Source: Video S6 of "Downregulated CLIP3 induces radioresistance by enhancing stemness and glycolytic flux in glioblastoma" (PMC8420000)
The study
The authors work with human glioblastoma cell lines, patient-derived glioblastoma stem-like cells and mouse xenografts. They ask how the proteins Spy1 and CLIP3 relate to the response to ionizing radiation, to stemness and to glucose metabolism, including the handling of the glucose transporter GLUT3 inside cells.

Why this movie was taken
It is one of a set of live-cell movies of two glioblastoma lines (U87MG and T98G), each filmed untreated, after radiation, or after CLIP3 knockdown. This one shows T98G cells stably expressing GFP-tagged GLUT3 and treated with CLIP3 siRNA. Confocal imaging (LSM 800) was done at 37 °C in glass-bottom dishes. There is a single greyscale panel; the white signal should be GLUT3-GFP, the only marker named for these movies. No clock or scale bar is visible in the frames seen, and the frame interval is not stated in the text available.

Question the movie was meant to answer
Where is GLUT3-GFP in T98G cells treated with CLIP3 siRNA, and do GFP-containing structures move over time, and if so, where?

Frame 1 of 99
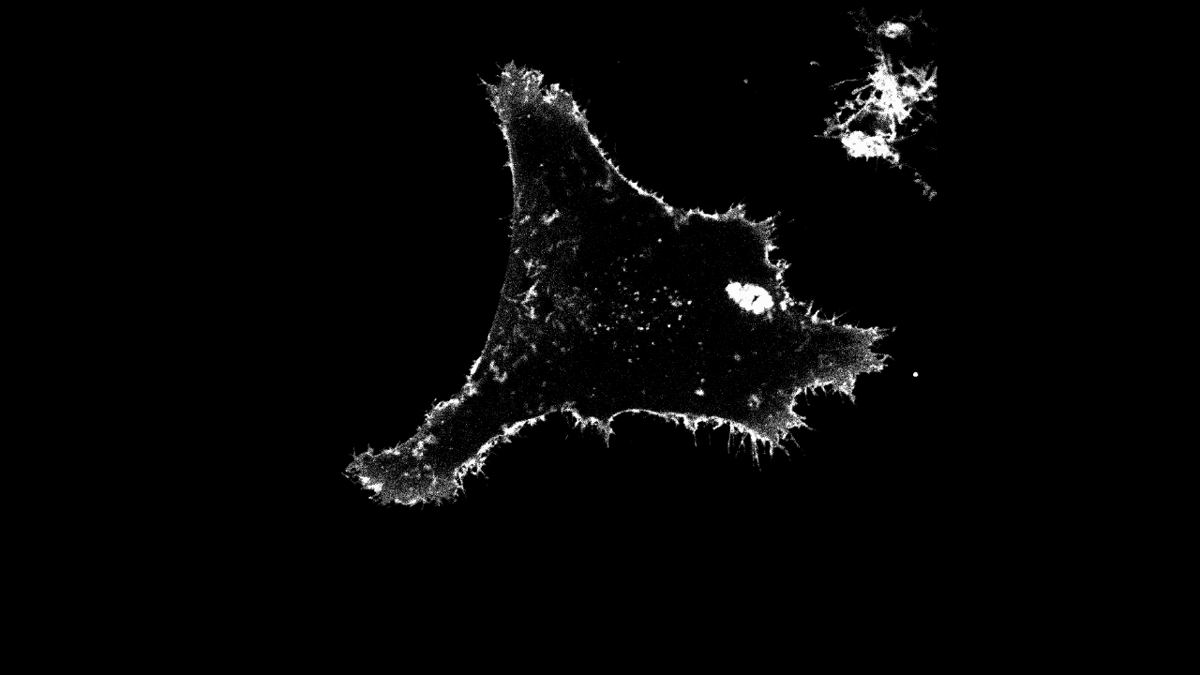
This T98G glioblastoma cell carries much of its GLUT3-GFP at the plasma membrane, with a smaller pool inside. GLUT3 is a high-affinity transporter that lets glucose flow down its gradient, so it feeds glycolysis only while it sits in the surface membrane. Transporters of this kind are generally delivered from the Golgi, taken back by endocytosis, and then recycled or sent to lysosomes. CLIP3 is a Golgi- and membrane-associated protein that in adipocytes has been linked to AKT signalling and GLUT4 traffic. The siRNA therefore asks how GLUT3 is distributed and moved when CLIP3 is reduced, though the frame cannot show how complete the knockdown is.

The cell is spread and anchored by three broad protrusions, with concave edges between them that suggest contractile tension. GLUT3 outlines this edge and its many fine filopodia or retraction fibres. Scattered puncta deep in the cell are probably endosomes or transport vesicles, while the short wavy streaks on one side could be surface folds or tubular compartments. The very bright compact mass near one edge is ambiguous: a GLUT3-rich internal compartment, an aggregate, or a cell fragment lying on top. A neighbour, only partly in view, is intensely labelled and spiky. One frame cannot say whether any puncta move, or which way.

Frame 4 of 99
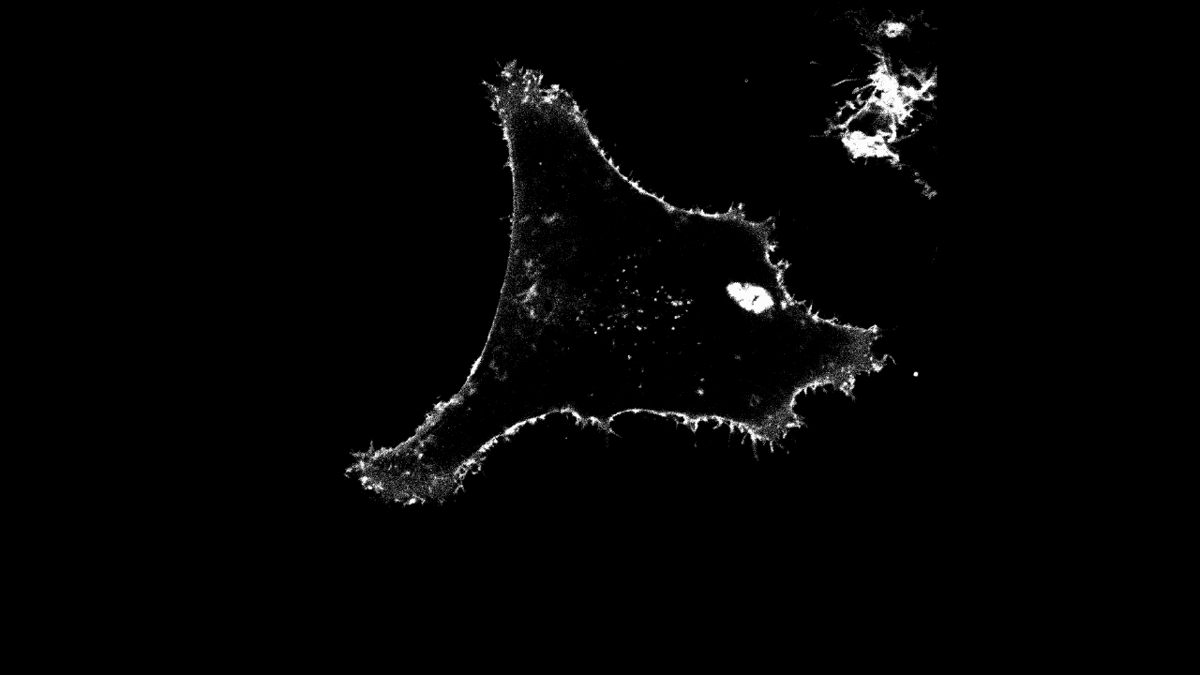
The cell keeps most of its visible GLUT3-GFP at the plasma membrane. Its three anchored protrusions and taut concave edges barely move, so the surface pool is not obviously being emptied. The wavy streaks and diffuse haze along one side fade progressively in place, without breaking into vesicles or moving inward. Many fine filopodia along the lower margin also fade or shorten, while the deep puncta stay sharp. Loss of both together is better explained by the optical section shifting off a membrane sheet near the glass than by endocytosis or bleaching, and it favours surface folds over tubular compartments for the streaks.

The puncta rearrange slightly but stay clustered deep in the cell, with no visible stream toward the edge. One faint punctum below the cluster does shift step by step toward the lower margin, by about 2% of the cell's length, so individual compartments can move even though the group does not. That would fit endosomes making short movements. The bright compact mass holds its position and shape, unlike a trafficking vesicle, but its identity remains open.

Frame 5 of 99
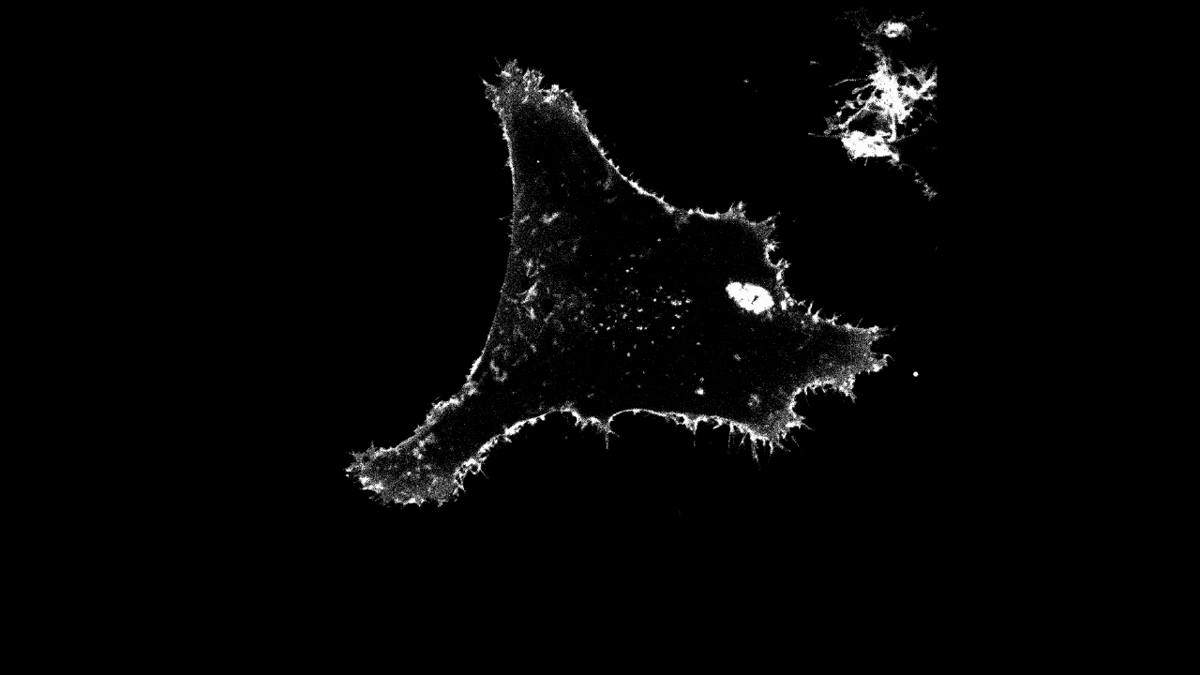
The cell's surface GLUT3 pool was not lost after all. The wavy streaks and diffuse haze along one side return with the same positions and shapes, and fine filopodia or retraction fibres reappear together along the lower margin and the neighbouring protrusion. Endocytosed transporter would be unlikely to come back in the same pattern, and bleaching would not reverse. This strengthens the reading that the optical section moved back toward membrane near the glass. Such a simultaneous return of so many fibres also argues against regrowth by actin polymerisation, although individual filopodia may still be changing.

The deep puncta remain in the same central region, and several groups, including those nearest the bright mass and a pair near the lower margin, keep nearly the same arrangement. At least some GLUT3-containing compartments are therefore making little net movement, perhaps because they are tethered endosomes. No outward or inward stream is evident, and the bright mass stays put.

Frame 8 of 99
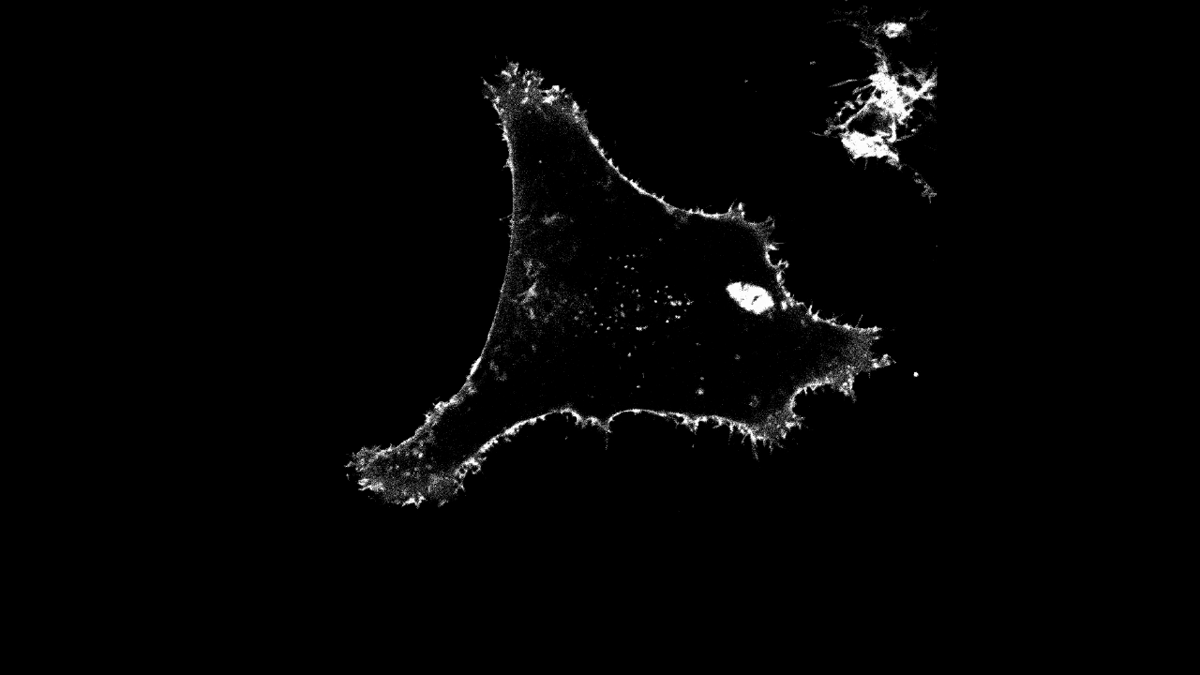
The cell again shows no net redistribution of GLUT3. Its streaks and haze along one side fade step by step in place, and the fine fibres along the lower margin weaken, while the main edge outline and deep puncta persist. This is the second such fade, with an abrupt return between them, so the frames probably step repeatedly through several depths, starting nearer the glass. Endocytosis would not be expected to reset so sharply.

The central puncta still form a loose cluster. The group facing the bright mass and the pair near the lower margin hold their places, while a short row higher in the cluster becomes clearer. These GLUT3-containing compartments, probably endosomes, seem to occupy a deeper level than the streaks and show no directed run toward or away from the edge. The puncta rearrangement I suggested at frame 4 may therefore partly reflect different depths, so motion is best judged between matching phases of the cycle.

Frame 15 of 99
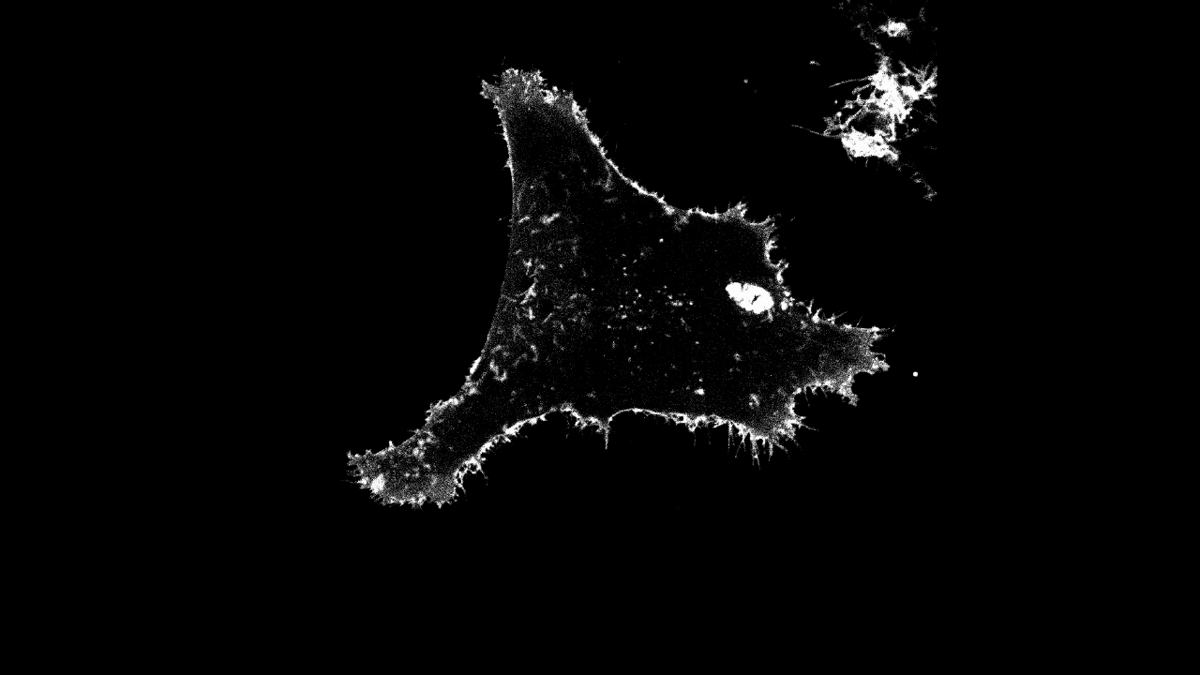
The cell still shows no net shift of GLUT3 between its surface and interior. The streaks along one side regain their familiar pattern and fine fibres lengthen together along the lower margin, most sharply in the latest frame, which again suggests focus returning to near-glass membrane rather than new delivery. Because this recovery begins unevenly before its final jump, irregular focus drift now explains the changes at least as well as the repeated depth steps I proposed at frame 8.

One local change stands out: in the lower-left protrusion, a GLUT3-rich patch brightens over several frames, starting before the final jump. It could be membrane folding into a ruffle or GLUT3 compartments gathering there, but focus may contribute, and no puncta are seen travelling into it.

The central puncta keep their loose cluster, and a small ring-like compartment near the lower-right margin, perhaps an enlarged endosome with GLUT3 in its limiting membrane, stays in place. Neither shows directed transport.

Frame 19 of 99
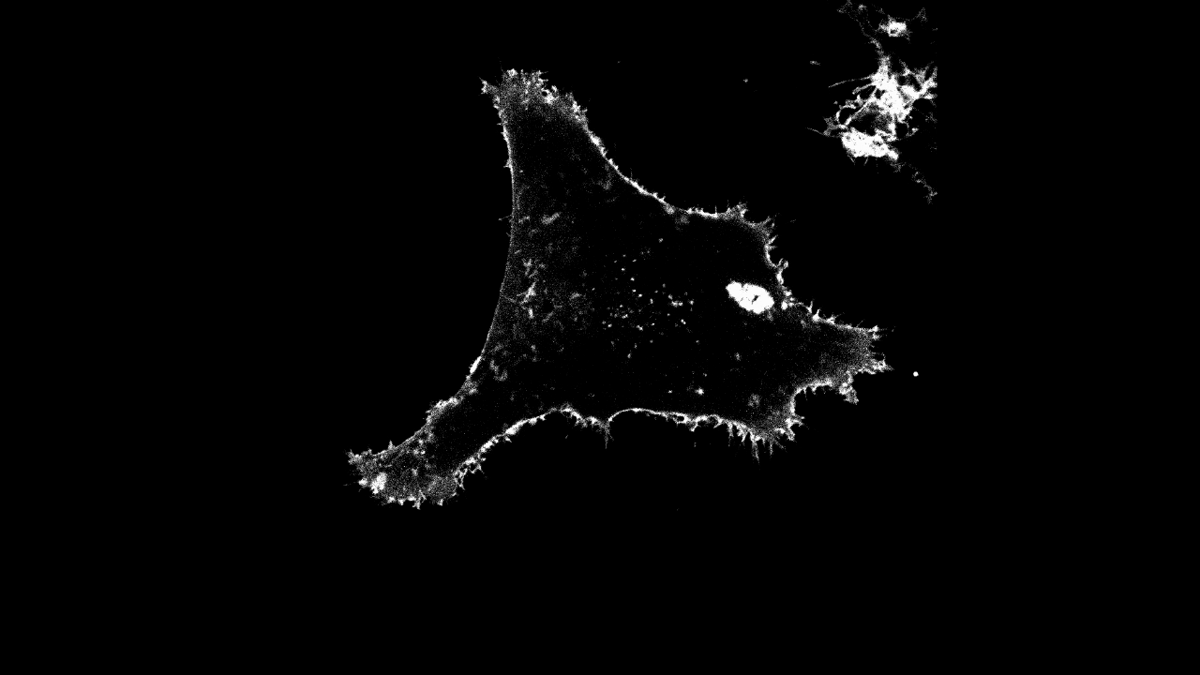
The cell keeps the same overall GLUT3 distribution, but a few internal compartments now move visibly. The small compact compartment that lay just above a broader one near the lower margin starts to slide away from it by frame 19, while the broad one stays fixed. A second small punctum slips along beside the lower margin over frames 16–19, and one above the cluster steps inward toward it. Each covers only about 1–2% of the cell's length. Movement next to stationary neighbours is not a focus effect; short motor-driven steps of endosomes or vesicles are likely.

The rest of the cluster, including the short row facing the bright mass, stays local. The streaks along one side and the fine fibres at the lower margin weaken together without changing position, with a slight recovery at frame 18, while the puncta hold their brightness against a darker surround. That fits the optical section leaving near-glass membrane better than GLUT3 leaving the surface.

The GLUT3-rich patch in the lower-left protrusion stays compact and stops building, so it gives no further sign of compartments gathering there.

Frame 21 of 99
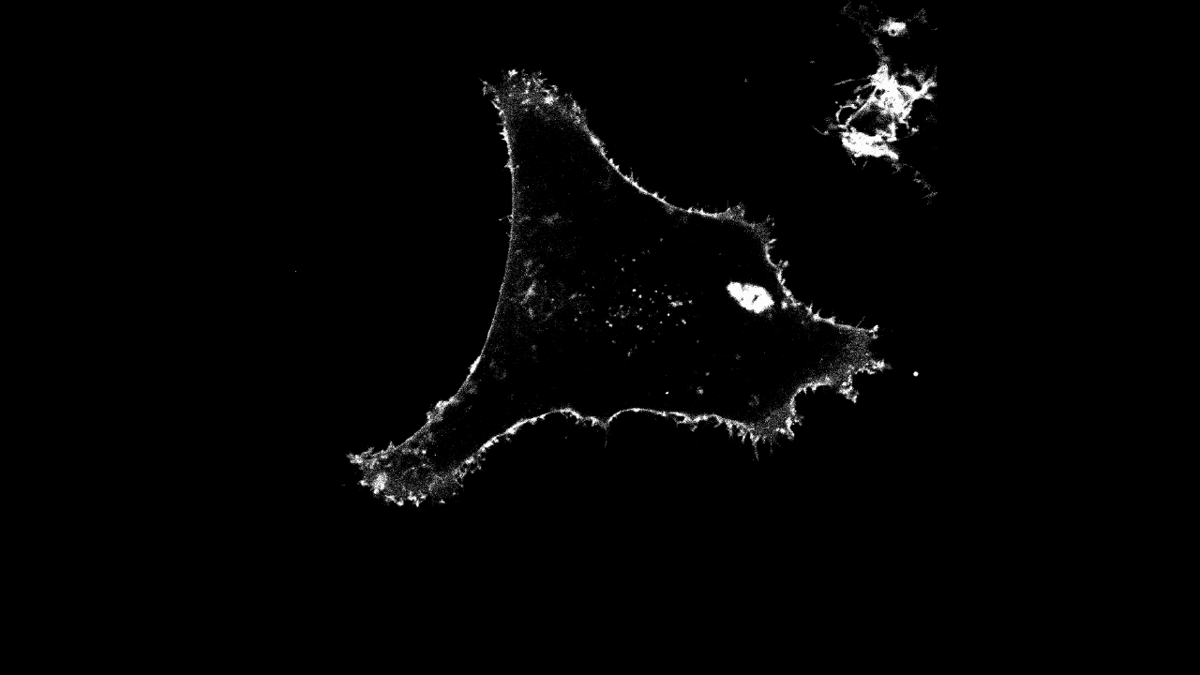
The cell holds most of its GLUT3 in a continuous surface outline and a central cluster, with no visible exchange between them, while a few small compartments keep moving. The compact compartment near the lower margin continues to slide away from its broader partner, which stays put. The small punctum beside that margin has shifted further along it, by about 3% of the cell's length since frame 16, running parallel to the membrane rather than into it. Such paths suggest transport or tethered wandering along the cytoskeleton, which a change of focus would not produce.

The side streaks and the surface haze dim further in place, most clearly at the last step, and the thin membrane at the protrusions loses some signal too. This still fits the optical section leaving near-glass membrane better than internalisation, because no new puncta build up beneath the edge. The short row facing the bright mass stays put while several puncta higher up weaken, and the ring-like compartment stays in place, though fainter.

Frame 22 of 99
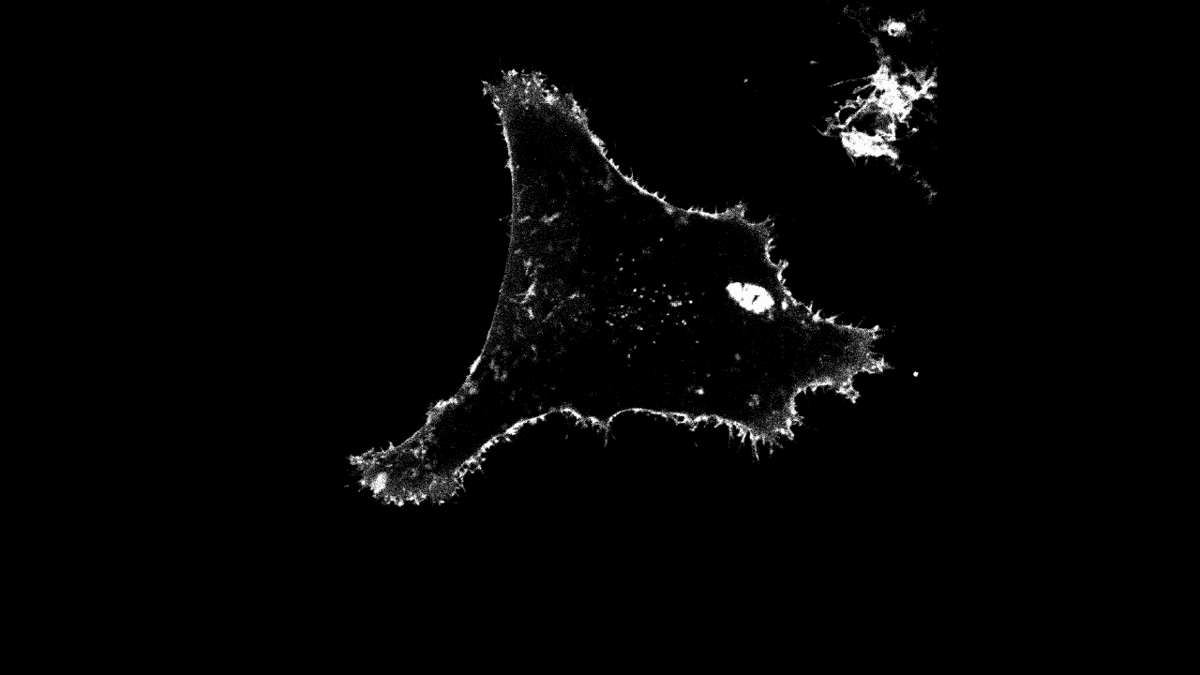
The cell still holds GLUT3 in its two established pools, and this third abrupt recovery of the surface signal is again not delivery. The side streaks return in their earlier pattern, while haze across the right-hand protrusions and fibres along the lower margin strengthen in the same step. Exocytosis would hardly restore so many separated sites at once in the same shapes, so a focus shift toward near-glass membrane remains the better reading.

The central puncta, including the short row facing the bright mass, stay visible and in place as the streaks return, so the two are less separated in depth than I suggested at frame 8. The ring-like compartment also becomes clearer without moving.

The compact compartment near the lower margin is still present, now clearly apart from its fixed broader partner. The punctum that had slipped along that margin is gone, and whether it left the section or fused cannot be told. A faint punctum also appears just beyond the outer end of the row, where one sat against it in the preceding frames, so it has probably begun to move off toward the right-hand protrusion.

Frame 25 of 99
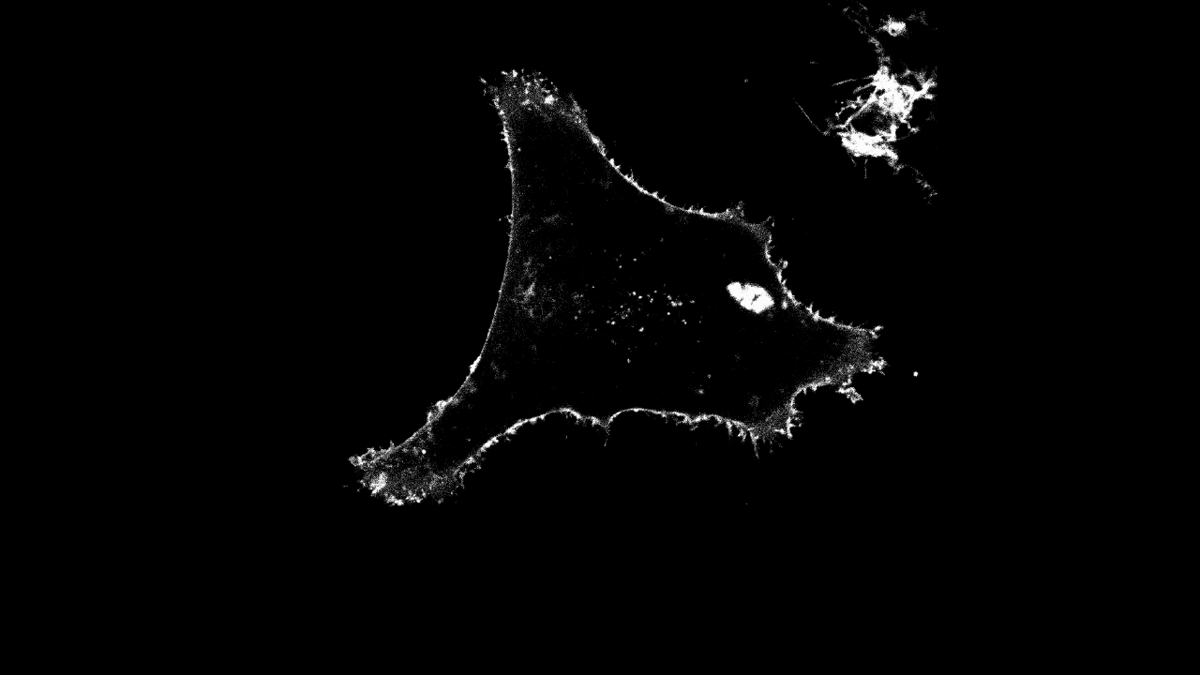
The cell shows no net exchange of GLUT3 between its surface and interior, but one small compartment leaves its place in the central cluster. A punctum that sat at the outer end of the row facing the bright mass moves away from it toward the right-hand protrusion, reaching about 3% of the cell's length from its frame 17 position by frame 25. It stays well short of the edge. The compact compartment near the lower margin also stays visible throughout and remains displaced from its broader partner. These are probably vesicles or endosomes on slow, directed excursions, while the row itself holds position.

The side streaks and the haze across the right-hand protrusions fade together in place, and the ring-like compartment dims, while the central puncta stay clear. This again fits the section moving off near-glass membrane rather than internalisation.

The neighbour shows a long, thin fibre at full length from frame 24, more likely a filopodium swinging or coming into focus than one growing.

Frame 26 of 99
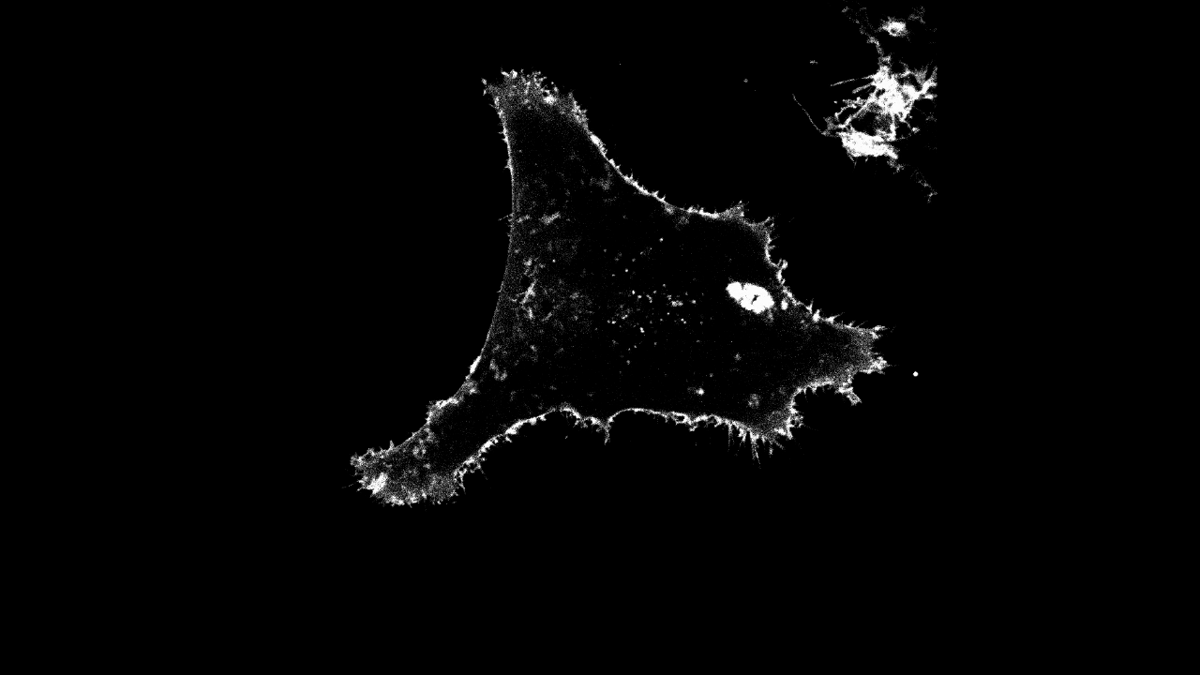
The cell again regains near-glass surface signal without any visible delivery of GLUT3. The side streaks, the haze in the right-hand protrusions and the fibres along the lower margin all strengthen in one step, in their earlier shapes. This is the fourth clear return, after frames 5, 15 and 22, and the uneven spacing fits irregular focus changes better than a fixed depth cycle.

The compact compartment near the lower margin stays visible and a little further from its broader partner, which brightens in place as near-glass membrane returns. Their growing separation is real movement, because the partner and the ring-like compartment stay fixed through every focus change. The punctum that left the row facing the bright mass remains beyond it, toward the right-hand protrusion. The row itself holds position, so most of these probable endosomes are locally confined while a few travel.

The neighbour's long fibre now curves and its tip has shifted, which supports a flexible filopodium or retraction fibre swinging.

